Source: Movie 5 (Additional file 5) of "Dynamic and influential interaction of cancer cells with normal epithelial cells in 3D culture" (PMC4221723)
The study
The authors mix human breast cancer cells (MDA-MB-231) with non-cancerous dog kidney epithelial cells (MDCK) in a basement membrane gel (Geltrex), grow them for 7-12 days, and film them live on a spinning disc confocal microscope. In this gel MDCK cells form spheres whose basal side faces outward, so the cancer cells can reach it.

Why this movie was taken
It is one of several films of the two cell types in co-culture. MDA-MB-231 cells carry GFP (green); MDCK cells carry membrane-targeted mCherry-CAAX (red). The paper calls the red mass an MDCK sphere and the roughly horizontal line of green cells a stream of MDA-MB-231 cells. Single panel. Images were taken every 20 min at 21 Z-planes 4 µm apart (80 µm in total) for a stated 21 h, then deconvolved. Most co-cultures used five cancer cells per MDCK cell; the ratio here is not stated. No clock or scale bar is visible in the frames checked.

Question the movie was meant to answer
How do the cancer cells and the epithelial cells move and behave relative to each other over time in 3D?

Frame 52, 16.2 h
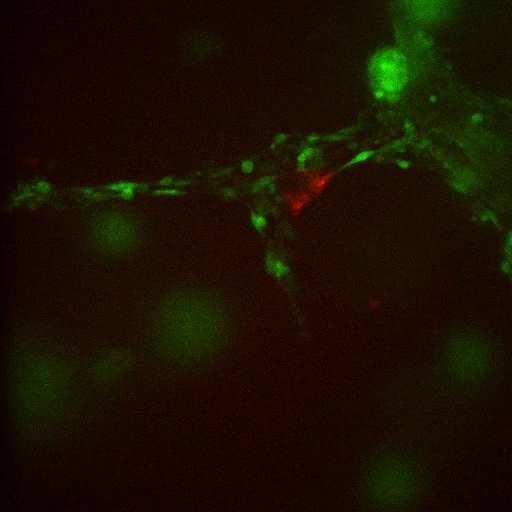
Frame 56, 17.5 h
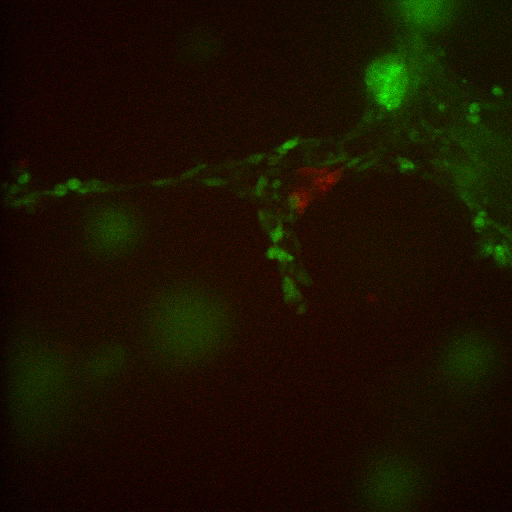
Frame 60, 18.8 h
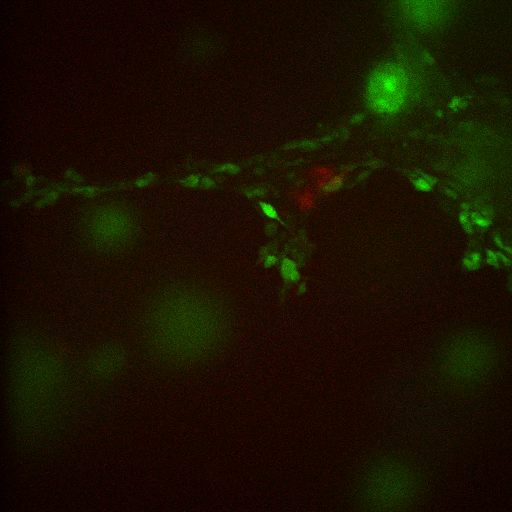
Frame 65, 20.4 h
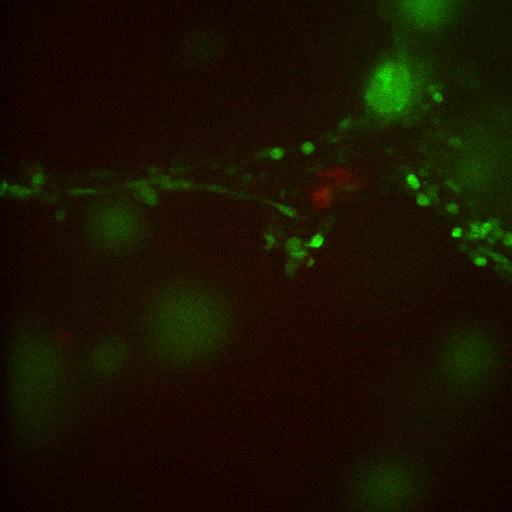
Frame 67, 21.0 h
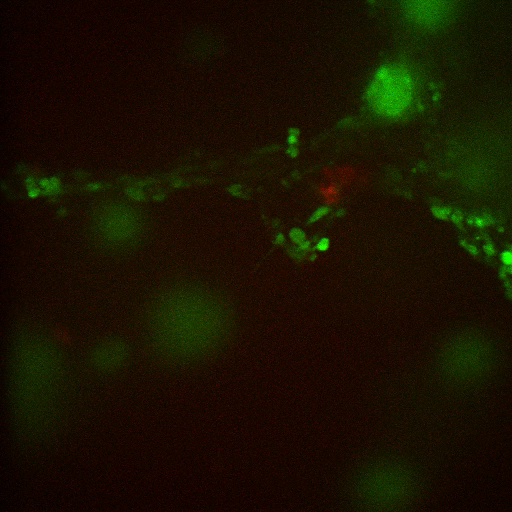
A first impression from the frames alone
The sphere moves faster toward the network just as the visible strand on that side rounds up and empties. Seen: elongated cells on the network-side strand become separate round bodies from about 19.1 h and a gap opens. The sphere does not recoil. It moves toward the gap, with its clearest step by eye between 19.1 and 19.7 h. Inference: losing a pulling strand should let the sphere spring back, so those cells were probably not the main load at that moment. Tension may be stored in cell-poor remodelled matrix or carried by the upper strand to the bright cluster. Alternatively, the opposing pull from the branch or distal stream weakened first, or the MDCK cells crawl by themselves.

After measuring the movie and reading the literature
Epithelial clump speeds up as its tether empties
In one film, a clump of normal epithelial cells moved faster toward a breast cancer cell network just as the bright cells linking it to that network left or rounded up, and it did not spring back; faint signal still filled the gap, so what moved it is unknown.

What would settle the cause, cutting the strand, labelling the gel, or viewing depth, cannot be done with this flattened film. What follows rests on one sphere and one event.

Late in the film the MDCK sphere hangs at a corner: a cancer-cell stream to its left, a new branch below, and a strand leading right to the main network. The first reader saw that strand round up and empty while the sphere moved toward the gap.

The motion holds up. Between frames 52 and 61 the sphere drifts about 1 px per frame toward the network; from 61 to 67 it averages 3.5 px, with 4.8 px in each of the first two intervals and none of six steps backward. Masking bright green and following only the upper lobe gives the same jump; out-of-focus landmarks account for about 0.6 px of the first step. Bright cells leave the corridor in those intervals: 28%, 14%, then 0% of its area. The change-point test is modest (p=0.027), and similar steps occur earlier.

The description needs three corrections. Rounding is clear at the network end, but elongated cells beside the sphere appear to move under it toward the branch. The gap is not empty: dim signal widens from 55% to 72% of the corridor, so intact cells at another depth, the reader's own refuting condition, remain possible. And the branch moves the same way as the sphere, so it is not a clear opponent.

No recoil suggests that the departing bright cells were not the only link. It does not show that the gel stores tension. The favoured reading is that remaining links, dim cells, gel or upper strand, carried the sphere. Earlier it crept toward the stream with no visible bridging cell, though some landmarks shifted then too. Evidence points the other way as well: an earlier thinning was followed by a 2.1 px backward step, and for frames 53-61 speed rose with strand occupancy in one corridor but not reliably in a second. The main rival is exchange of places: two crossings by cancer cells accompany large steps, but later steps lack one.

None of four other movies has this arrangement. The paper reports the attraction; Fig. 2E shows the filled strand and then the gap, uncommented. Its clock implies about 2 h missing between frames 51 and 52, so comparisons across that break are unsafe.

Contracting cell cables in Matrigel, long-range gel displacement by these cells, and poor recoil after loss of tension are published. This is one ambiguous instance of known mechanics.

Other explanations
1. Exchange of places (about 20%): cancer cells moving left along the underside push the sphere right. For: 2 crossings (f54-56, f60-63) accompany 5.3 and 4.8 px steps. Against: in f65-67 it moves 2.6-4.5 px per frame with no clear leftward crossing. No formal test was made.
2. Opposing pull weakened first (about 15%): the branch tip shortened from f52 on. Against: steady, with no step at f61-62, and the left strand still looks attached and stretched to about f65.
3. MDCK cells crawl or the sphere changes shape (about 10%): two lobes change in relative brightness. Against: the branch travels with it.
4. Drift or bleed-through as main cause (under 5%): landmarks account for about 0.6 px of the first large step; green subtraction and upper-lobe tracking leave the rest.
Strand load: in f53-61 steps rose with strand occupancy (Spearman 0.68, p=0.04), which would favour the strand pulling then; a second corridor gave 0.58, p=0.10, and all frames gave -0.17 and 0.03. No conclusion follows.

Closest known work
Nearest: PMC4366230 (opened): breast tumour aggregates in Matrigel are joined by cell cables that contract and pull the smaller aggregate in. Same: similar gel, cell links, translocation. Differs: no epithelial sphere; the cable is intact during movement.
PMC8115695 (opened): in mammary organoids in collagen only a small part of the accumulated deformation is released after loss of cell tension. Same: little recoil. Differs: collagen I, measured matrix and laser cuts.
PMC13768457 (opened): MDA-MB-231 spheroids in basement membrane extract draw gel landmarks inward from over 500 um, mean 2.9 um/h with invasion matrix, 47.1 um/h without. Same cells, similar gel; the speed here lies between. Differs: no carried sphere, no strand loss.
PMC6590889 (keyword search of the paper gave no match; abstract): fibroblasts speed MDA-MB-231 coalescence.
PMC5635002 (abstract only): irreversible collagen remodelling by traction.
Left as new: one sphere of another cell type moving on while its bright cell link empties.

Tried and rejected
Drift and bleed-through as main cause (rejected). Fixed-fraction red tracking jumps between lobes late in the film and was replaced. First cross-correlation script failed. Strand occupancy as predictor of speed: unstable. Optical flow recovered a synthetic 5,2 px shift, but regional flow between real frames was too noisy to show which region pulls. Movie 11 as a natural release test: rejected. Two searches for mechanically coupled epithelial acini did not return the work sought.

